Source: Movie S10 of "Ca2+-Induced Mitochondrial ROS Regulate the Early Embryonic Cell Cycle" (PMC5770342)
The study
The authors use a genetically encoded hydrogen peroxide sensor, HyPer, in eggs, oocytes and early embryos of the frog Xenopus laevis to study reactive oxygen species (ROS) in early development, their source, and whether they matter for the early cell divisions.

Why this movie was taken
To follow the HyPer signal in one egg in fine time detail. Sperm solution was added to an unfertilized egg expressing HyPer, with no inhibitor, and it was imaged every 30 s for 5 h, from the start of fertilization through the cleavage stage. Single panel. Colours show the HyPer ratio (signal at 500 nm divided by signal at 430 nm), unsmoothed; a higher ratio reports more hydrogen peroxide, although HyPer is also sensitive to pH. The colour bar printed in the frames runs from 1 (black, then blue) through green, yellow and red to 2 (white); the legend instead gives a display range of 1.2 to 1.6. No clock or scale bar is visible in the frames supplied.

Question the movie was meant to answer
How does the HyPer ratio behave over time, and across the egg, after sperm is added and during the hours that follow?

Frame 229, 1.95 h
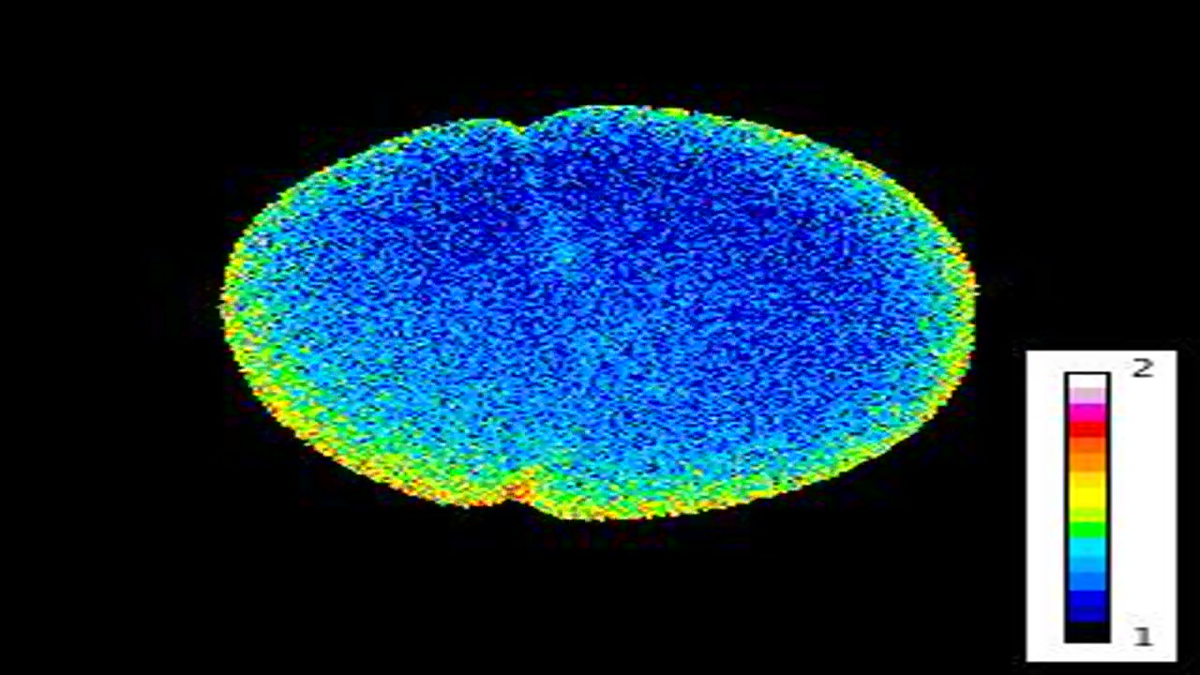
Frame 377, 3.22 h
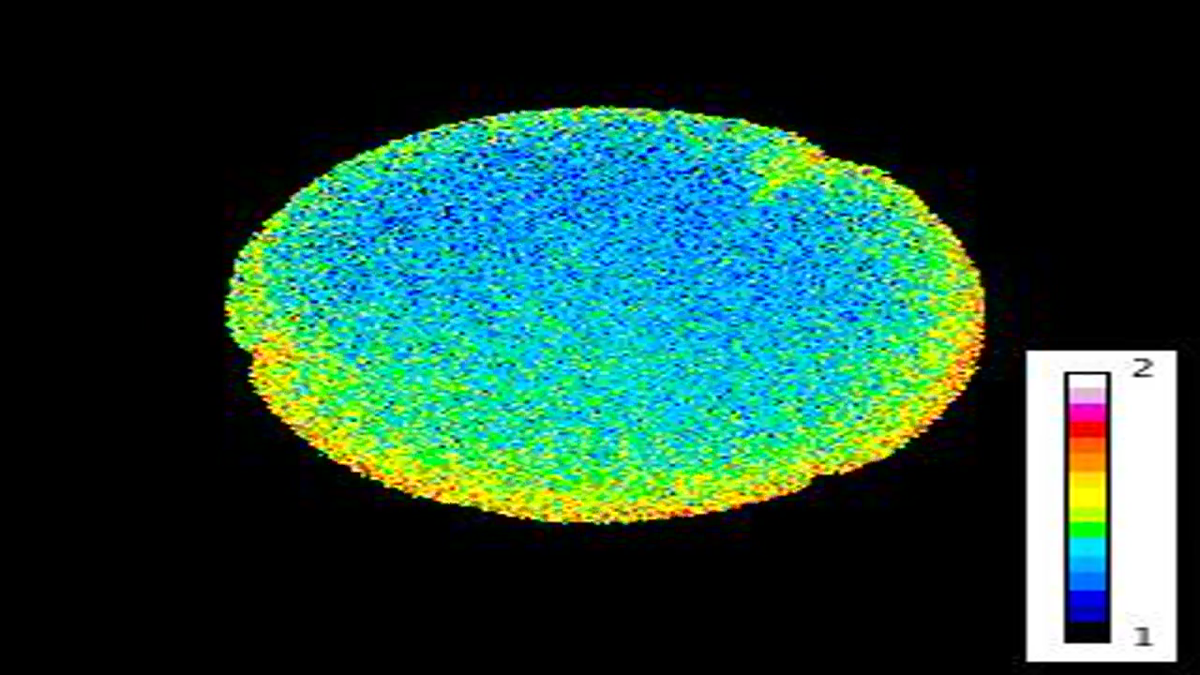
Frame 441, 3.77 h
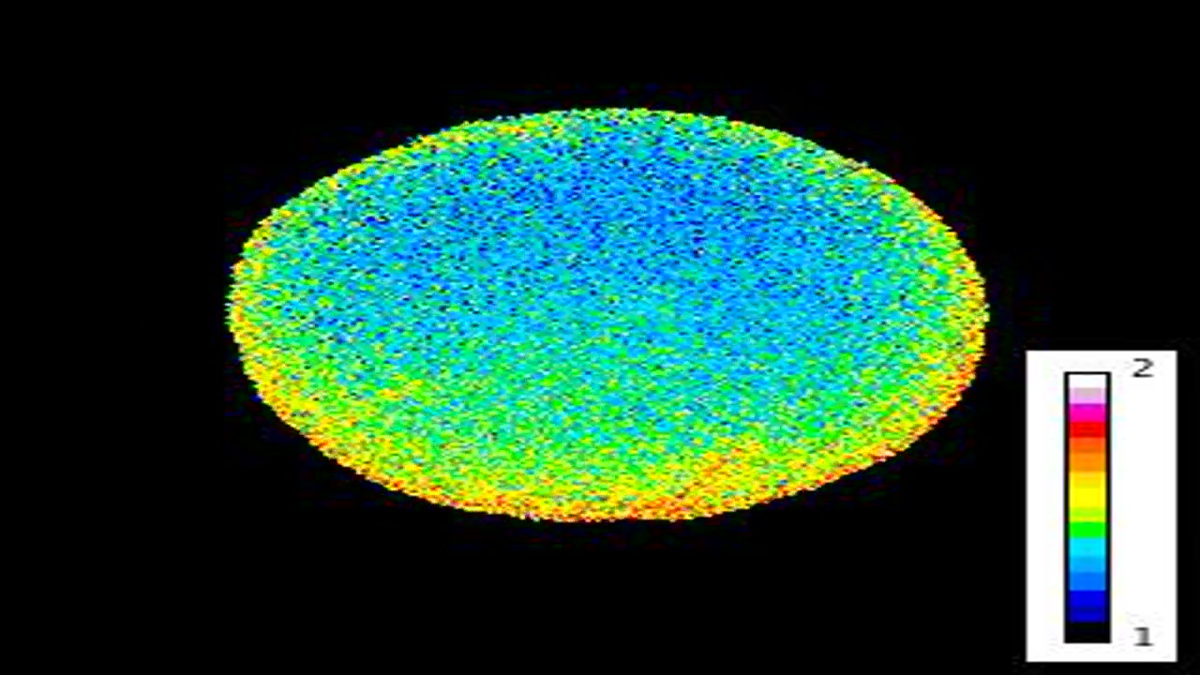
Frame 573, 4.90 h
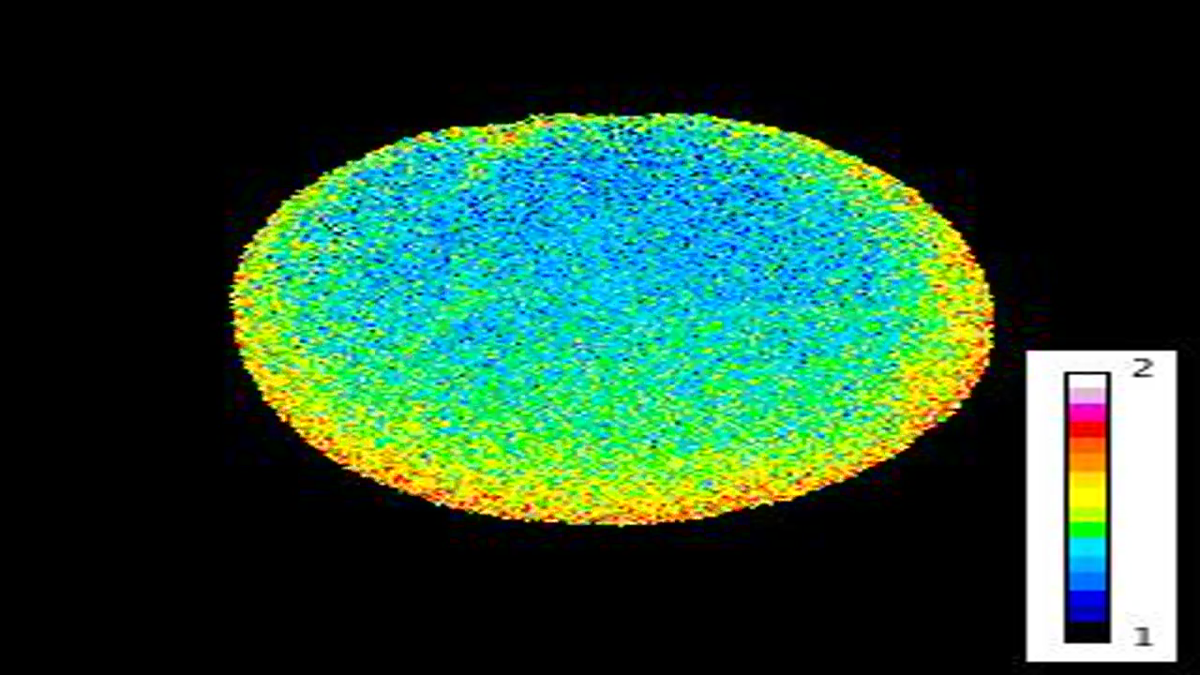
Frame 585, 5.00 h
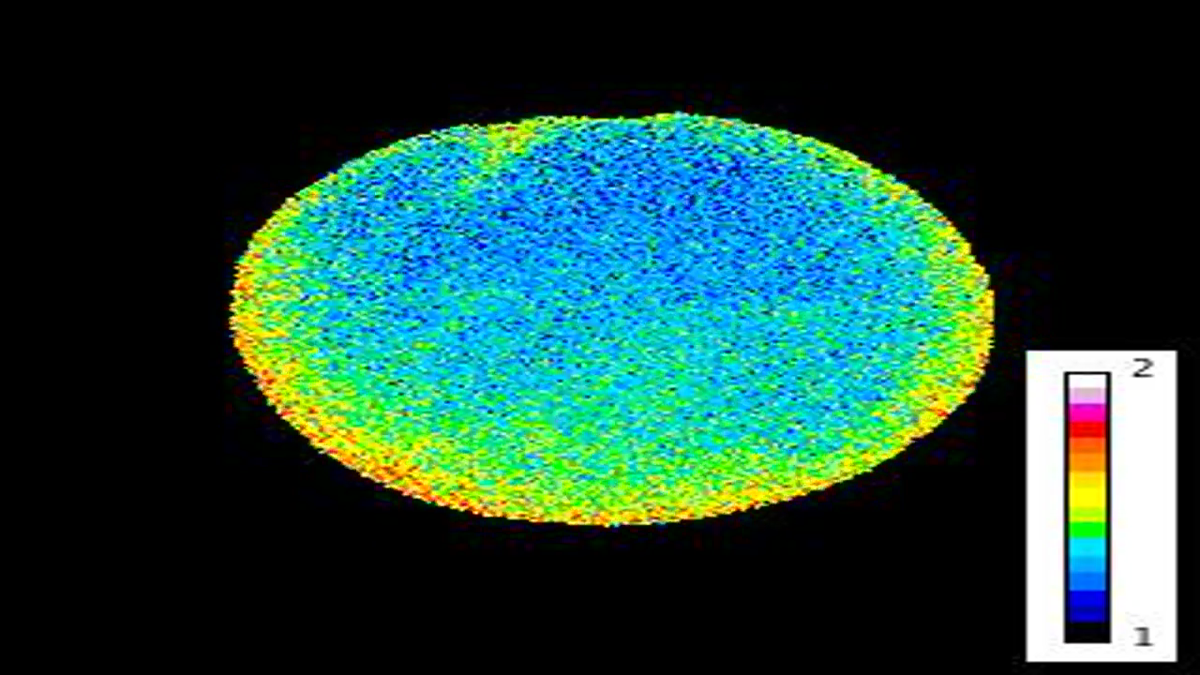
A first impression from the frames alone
The same region leads and the same region trails in successive cycles, a lasting phase order. Seen: near 1.95-1.99 h the lower-left margin is high while the upper interior is still low. At 3.00 and 3.57 h, and again at 4.00, 4.14, 4.56 and 4.71 h, the lower-left margin has risen while a low patch persists towards the upper right. The order does not reshuffle as furrows form. Earlier notes measured a 6-8 min lag. A fixed optical gradient changes level but not timing. Inference: regions may inherit a stable cell-cycle offset along an embryonic axis, such as animal-to-vegetal timing or the plane set by sperm entry, or a mitotic wave may restart from the same place each cycle. The lag looks absent or weaker in the first rise after sperm, so it may arise only once cycling begins.

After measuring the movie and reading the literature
Peroxide signal rises in order across embryo
In two of two dividing frog embryos that could be tested, the peroxide-sensor signal rises first on one side and about 5 to 10 minutes later elsewhere, in the same order in 5 of 7 and 8 of 8 measured cycles; this may reflect the known wave of the cell cycle through the egg, which was not measured here.

What could not be tested comes first. Neither embryo has a marked animal pole or sperm entry point, there is no regional pH control, no cell-cycle reporter and no embryo with cytokinesis blocked. The cause of the pattern is therefore open.

The pattern itself is real. A frog embryo expressing the peroxide sensor HyPer pulses about every half hour during cleavage. After decoding colour to ratio and scaling each small region to its own range, the lower-left side of S10 leads and the upper-right interior trails in 5 of 7 measured cycles, with a steady direction in the last 4. The 5-95% lag grows from 2.9 min (cycle from frame 156, where the order is absent) to 7.9 min. The other embryo, S11, shows upper left leading in 8 of 8 cycles, 4.3 to 9.6 min. A synthetic embryo pulsing in unison with the same brightness gradient and noise gives 0.2-1.1 min. Removing the limb keeps the effect. The first sperm-induced rise does not carry the later order, but is clipped by the display. S1 and S9 cannot test this.

Some measurements qualify it. Part of the pattern is radial: the limb is earlier than the centre even on the non-leading side. Bright regions tend to lead (correlation -0.81 and -0.65), although lag still varies within one brightness band.

The likeliest cause is that the ratio follows local cell-cycle phase, running from the animal side, hidden behind, to the vegetal side in view. In S11 the lead matches the first furrow position. In S10 it misses by 65-75 degrees, so the axis matches in 1 of 2 embryos. Of four correlations between furrow timing and ratio timing, one is significant (Spearman 0.76, n=9). Contraction, pigment or depth effects remain possible: the SypHer control does not oscillate (Fig. 7G), but it is a whole-embryo trace. Apparent speeds of about 75-137 um/min in later cycles rest on an assumed radius, exceed the extract value, and do not separate phase from trigger waves.

Ordered cell-cycle timing in Xenopus eggs is already known. The source paper reports the oscillation as whole-embryo traces, and searches found no report of its spatial order. What is left as new is that a peroxide-sensor rhythm is ordered in these two embryos: a new case of a known kind. Regional SypHer with a Cdk1 sensor would be the deciding test.

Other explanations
(1) Fixed level gradient, own-range, quantisation or noise alone: ~3%. Against: synchronous null <=1.1 min; rim sectors at equal radius differ in lag. For: lag correlates with level.
(2) Shape change, contraction wave, pigment movement, or different depth sampled at limb and centre altering the ratio in sequence: ~17%. For: embryos deform each cycle; the radial limb-first term is large. Against: whole-embryo SypHer does not oscillate (Fig. 7G), but regional SypHer is untested.
(3) pH wave: ~5%. Same SypHer evidence, same limit.
(4) Cell-cycle order set by sperm entry or another axis rather than animal-vegetal: ~12%. For: the S10 lead is oblique to the first notch. Not testable here.
(5) Furrow ingression driving the order: ~3%. Against: in S11 cycle 0 the furrow takes ~13 min to reach the far side while ratio lag spans 4.3 min.

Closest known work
Nearest opened: PMC5636809 (passages), on starfish Cdk1 gradients and contraction waves; states that spatial inhomogeneity of the cell cycle (metachronicity) has previously been shown in Xenopus and linked to surface contraction waves (citing Rankin & Kirschner 1997, Chang & Ferrell 2013, Perez-Mongiovi 1998; not opened). Same: ordered cell-cycle timing across a large egg. Left as new: the order seen in a peroxide-sensor ratio, in two Xenopus embryos.
PMC7755385 (passages): mitotic waves in Xenopus extract, 54 +/- 13 um/min, phase-wave-like in cycle 1 and from defined sources later; cites Anderson 2017 on embryonic division waves (not opened). Differs: extract, microtubules.
PMC5770342 (source, passages): same movies, whole-embryo oscillation only.
PMC11237086, PMC3136431, PMC3921120 (passages): trigger-wave speed, a model of calcium wave and synchrony, cleavage timing; no redox.
Searches for peroxide or redox waves in cleaving embryos returned only the source paper as relevant; the search covers open titles and abstracts only.

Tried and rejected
First cross-correlation without temporal smoothing locked many blocks at zero lag (shared frame noise); replaced by smoothed traces. Tested limb (r<0.8), equal-brightness band and a synchronous synthetic null: the order survives all three. Tested whether the first sperm-induced rise carries the order: no. Furrow-notch tests of the axis: 1 of 4 correlations significant, and no multiple-test correction was applied. S1 and S9 looked at and not usable for regional phase.

